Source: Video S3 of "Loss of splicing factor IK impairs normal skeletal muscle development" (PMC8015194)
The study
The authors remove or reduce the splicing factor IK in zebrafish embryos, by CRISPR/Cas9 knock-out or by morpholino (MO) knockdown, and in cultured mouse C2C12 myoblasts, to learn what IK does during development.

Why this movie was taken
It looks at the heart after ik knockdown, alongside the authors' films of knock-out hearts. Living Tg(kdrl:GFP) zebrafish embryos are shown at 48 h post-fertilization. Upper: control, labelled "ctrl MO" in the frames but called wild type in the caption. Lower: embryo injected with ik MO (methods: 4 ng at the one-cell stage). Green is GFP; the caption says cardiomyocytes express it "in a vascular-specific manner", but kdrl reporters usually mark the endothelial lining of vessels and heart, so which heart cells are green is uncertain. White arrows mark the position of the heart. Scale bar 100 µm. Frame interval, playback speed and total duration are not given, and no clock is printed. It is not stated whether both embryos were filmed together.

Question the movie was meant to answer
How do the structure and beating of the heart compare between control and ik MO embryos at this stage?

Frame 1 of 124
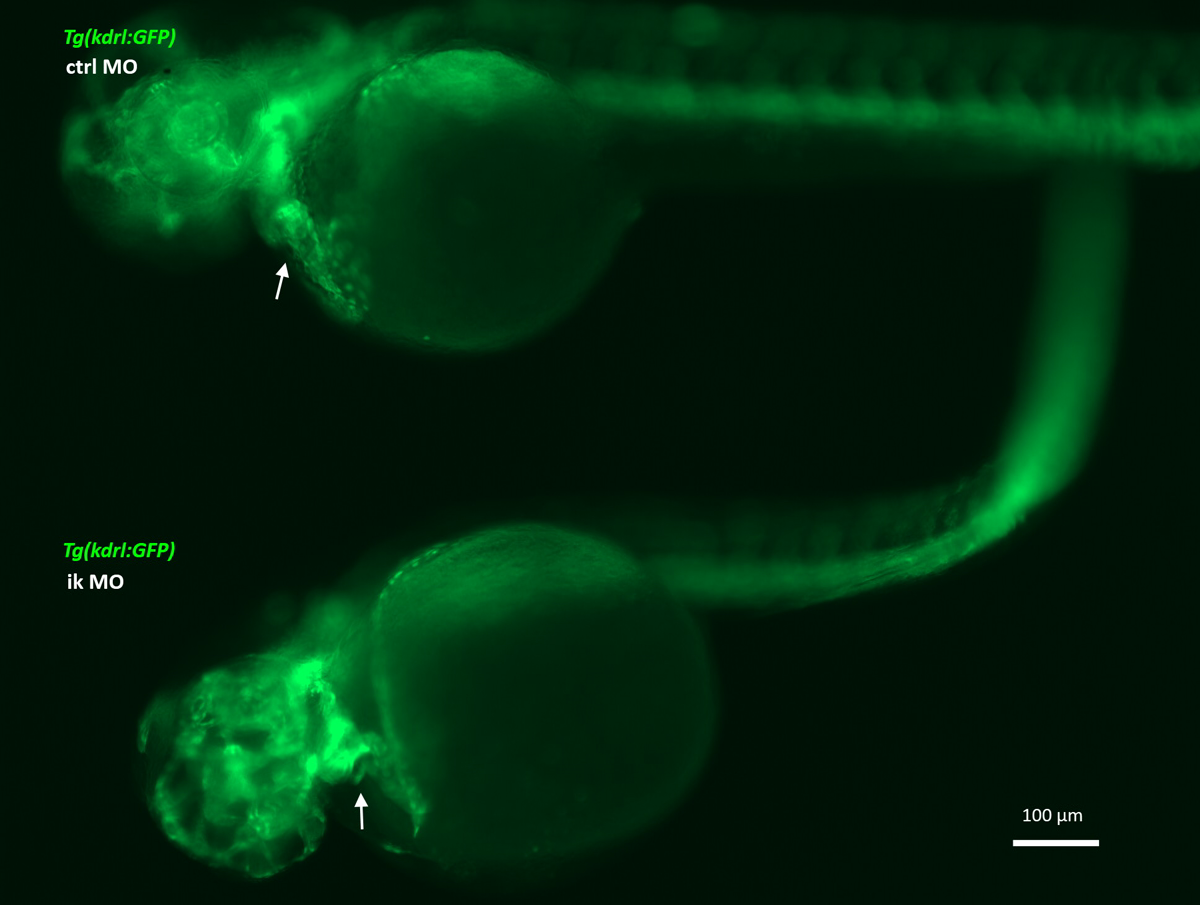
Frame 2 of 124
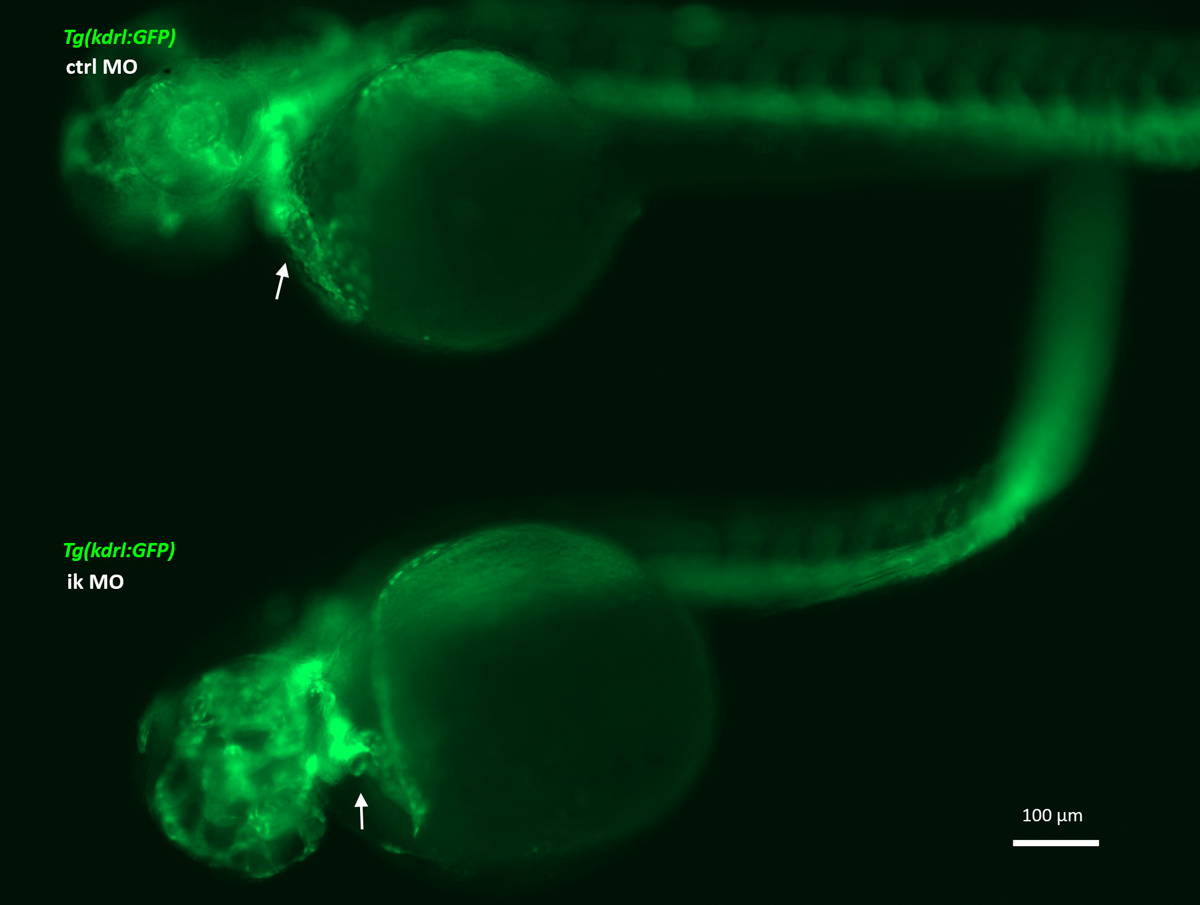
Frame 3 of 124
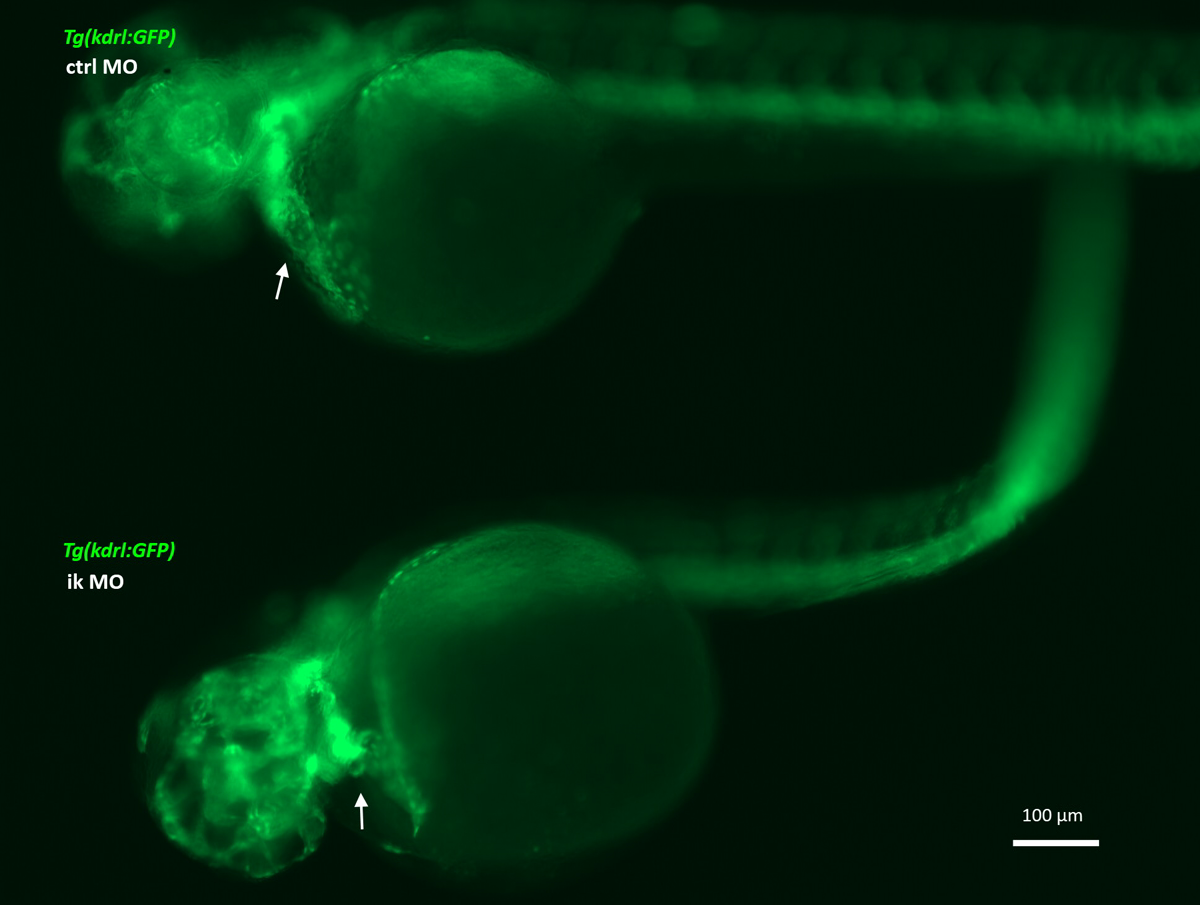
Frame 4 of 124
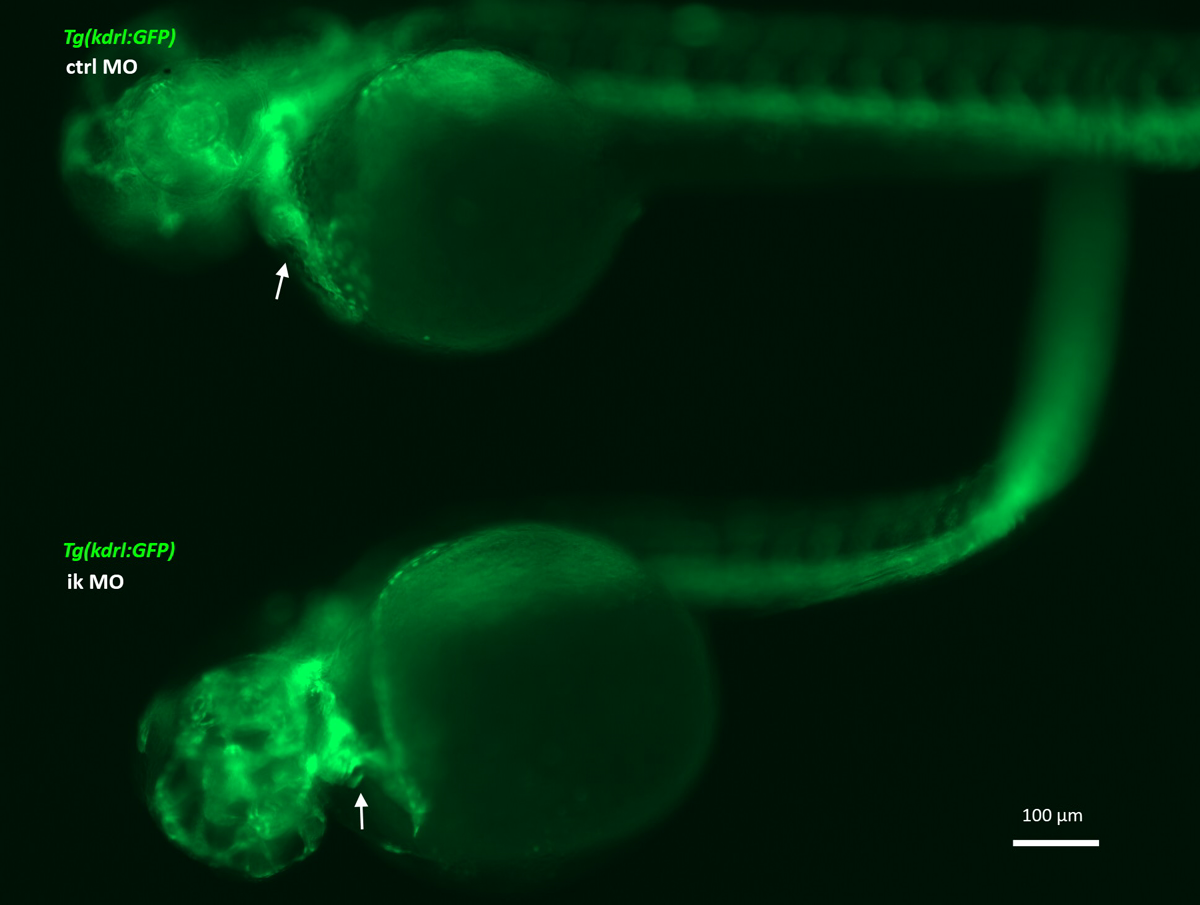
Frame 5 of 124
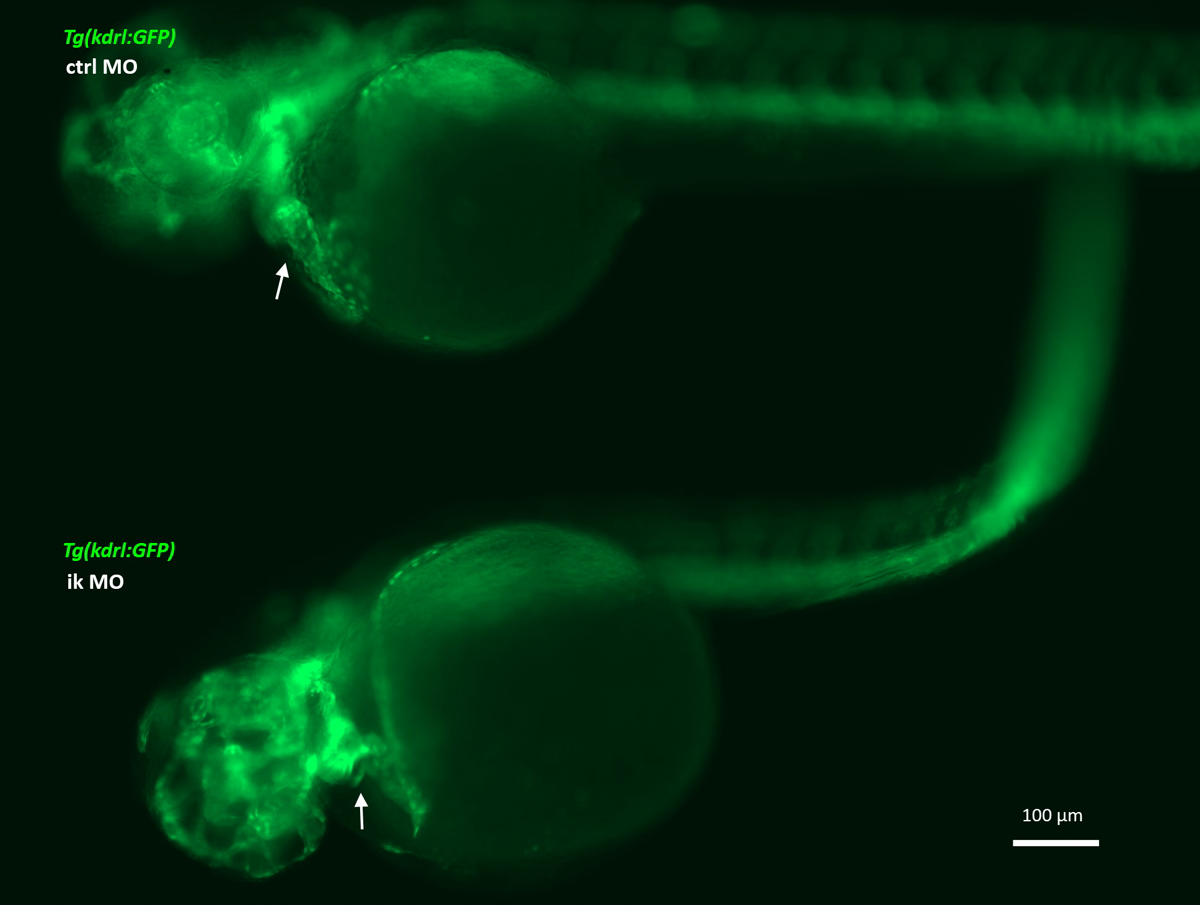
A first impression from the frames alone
The morphant heart keeps its contraction order although its inflow part is a thin strand; visible motion starts at the ring, not at the yolk tip. Frames show the ring closing into a smooth bridge (4, 25, 46, 67), then the head-side lining swelling (5, 43, 64, 81, 85, 102), then drawing in as the ring reopens (2, 3, 36, 109, 113). The tapered strand and its tip barely move. In a normal zebrafish heart the pacemaker lies at the inflow end, near the yolk. Three explanations remain: the strand is a stretched, weakly contracting atrium; it is only venous inflow and the ring is the atrium; or the beat starts at the ring. Abnormal shape with preserved order suggests that IK loss affects chamber form more than conduction polarity, which is inference from one embryo.

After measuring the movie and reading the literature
Knockdown heart probably beats from yolk side headward
In one ik-knockdown zebrafish embryo, sorting the film's 124 frames by beat phase suggests that the misshapen heart contracts from its yolk side towards its head side, as the one control heart does, but the film is too slow to fix exactly where each beat starts.

First, what counts against the simple answer. In the single control heart the beat visibly spreads along the inflow: at phase 0.36-0.40 the outer inflow has moved in 6 of 6 frames and its base in 0 of 6. In the single morphant the middle of the thin strand does not lead. It has moved in 0 of 5 frames at phase 0.44-0.48, when the strand base has moved in 5 of 5. Compared with the head half of the ring, the mid strand moves alone in 0 of 16 frames and the ring half alone in 7. So an origin beside the ring is not excluded.

The difficulty is sampling. The film gives 4.2 frames per morphant beat. Because the beat is regular, the 124 frames can be sorted by phase, and the sorted beat explains about 98% of pixel variance. Sorted, the morphant shows strand-base brightening, ring closure, head-side swelling and drawing in, the same direction as the control.

The strand base precedes the yolk half of the ring in 134 of 135 analysis settings, with one tie; frame by frame it moves alone in 2 or 6 of 16 and the ring half alone in 0. The lead is about 0.4 frame. Against the head half the fitted test agrees in 135 of 135, while the frame-by-frame test is split (2 to 0, then 0 to 1). The head lining leads in 18 of 135 settings, and in 4 of 16 frames once drift is removed. The control ventricle also moves early in this test, so it cannot read order there.

The still tip is not a defect: its range is 0.50 px in the morphant and 0.24 px in the control, and the strand moves at least as much as the control inflow.

In the 2 dpf film, delay grows from the yolk side in 27 of 27 beats of one knock-out and 37 of 37 of one wild type. The 3 dpf film does not repeat this: results change when the measuring box is shifted.

What is seen is a probable yolk-to-head order of wall motion in one morphant. Chamber identity, pacemaker site, conduction and any role of IK are untested; no marker in these films can test them.

The paper reports a slightly slow heartbeat and no significant structural change in MO hearts, without order in the passages read; the five figures opened do not show this experiment. Inflow-first contraction at 2 dpf, also in a slow mutant heart, is established. The result is ordinary. High-speed imaging with a chamber marker in several embryos would decide where the beat starts.

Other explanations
1) The beat starts at or beside the ring (short or displaced venous pole, or ectopic start), about 20%. For: mid strand not first; head half of ring alone in 7 of 16 frames against mid strand, and 1 against 0 against strand base after drift removal. Against: strand base leads both ring halves in motion energy (134 and 135 of 135), and mid-strand motion is weak, so its departure is detected late.
2) The strand is a stretched, weakly contracting atrium, about 25%; this and 3 concern identity and overlap with the question of order. For: narrow. Against: its motion range is not below that of the control inflow.
3) The strand is mainly venous inflow and the ring is atrium, about 55%. For: still tip, as in the control; motion grows towards the ring. Undecided without chamber markers.
4) Strand-base movement is passive pull by neighbouring tissue, about 15%. For: strand moves together and no inner wave is resolved. Against: lead over yolk half of ring.
5) Aliasing has reversed the order, about 3%. Against: the control in the same file runs from inflow to ventricle. No clock is given, and joint filming is not stated.

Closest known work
Nearest: PMC3473062 (opened, passages). In 2 dpf wild-type and isl1 mutant zebrafish, contraction starts in the inflow region, continues through the atrium, then the ventricle; the order survives in a slow mutant heart. Same: order and stage. Different: gene, faster filming, no reported thin strand in the passages read. Left as new: only that one ik morphant probably shows the same order.
PMC8015194 (opened): the source; rate and structure, no order.
PMC3277282 (opened, passages): rbm24a/b morphants have looping defects and slow hearts at 48 hpf; order not described in the passages read.
PMC8752364 (opened, searched words gave no match): no comparison made.
The earlier ik MO heart paper (ref. 33) was not found in the open collection, so it could already report this.

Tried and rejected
Repeats, splices, drift: none found. Per-pixel phase maps were patchy in the bright head lining. Band width did not show a narrower moving band in the morphant. Departure from a rest image, flat or drift-removed, separates inflow zones in the control but not head-side zones, and gave mixed results in the morphant. Order in the 3 dpf film failed under box shifts. A first load of the brightfield films ran out of memory and was redone on crops of the first 300 frames. My first draft said onset ranges along the heart do not overlap and that the wave is resolved from the strand; mid and base do overlap, and I withdraw that.

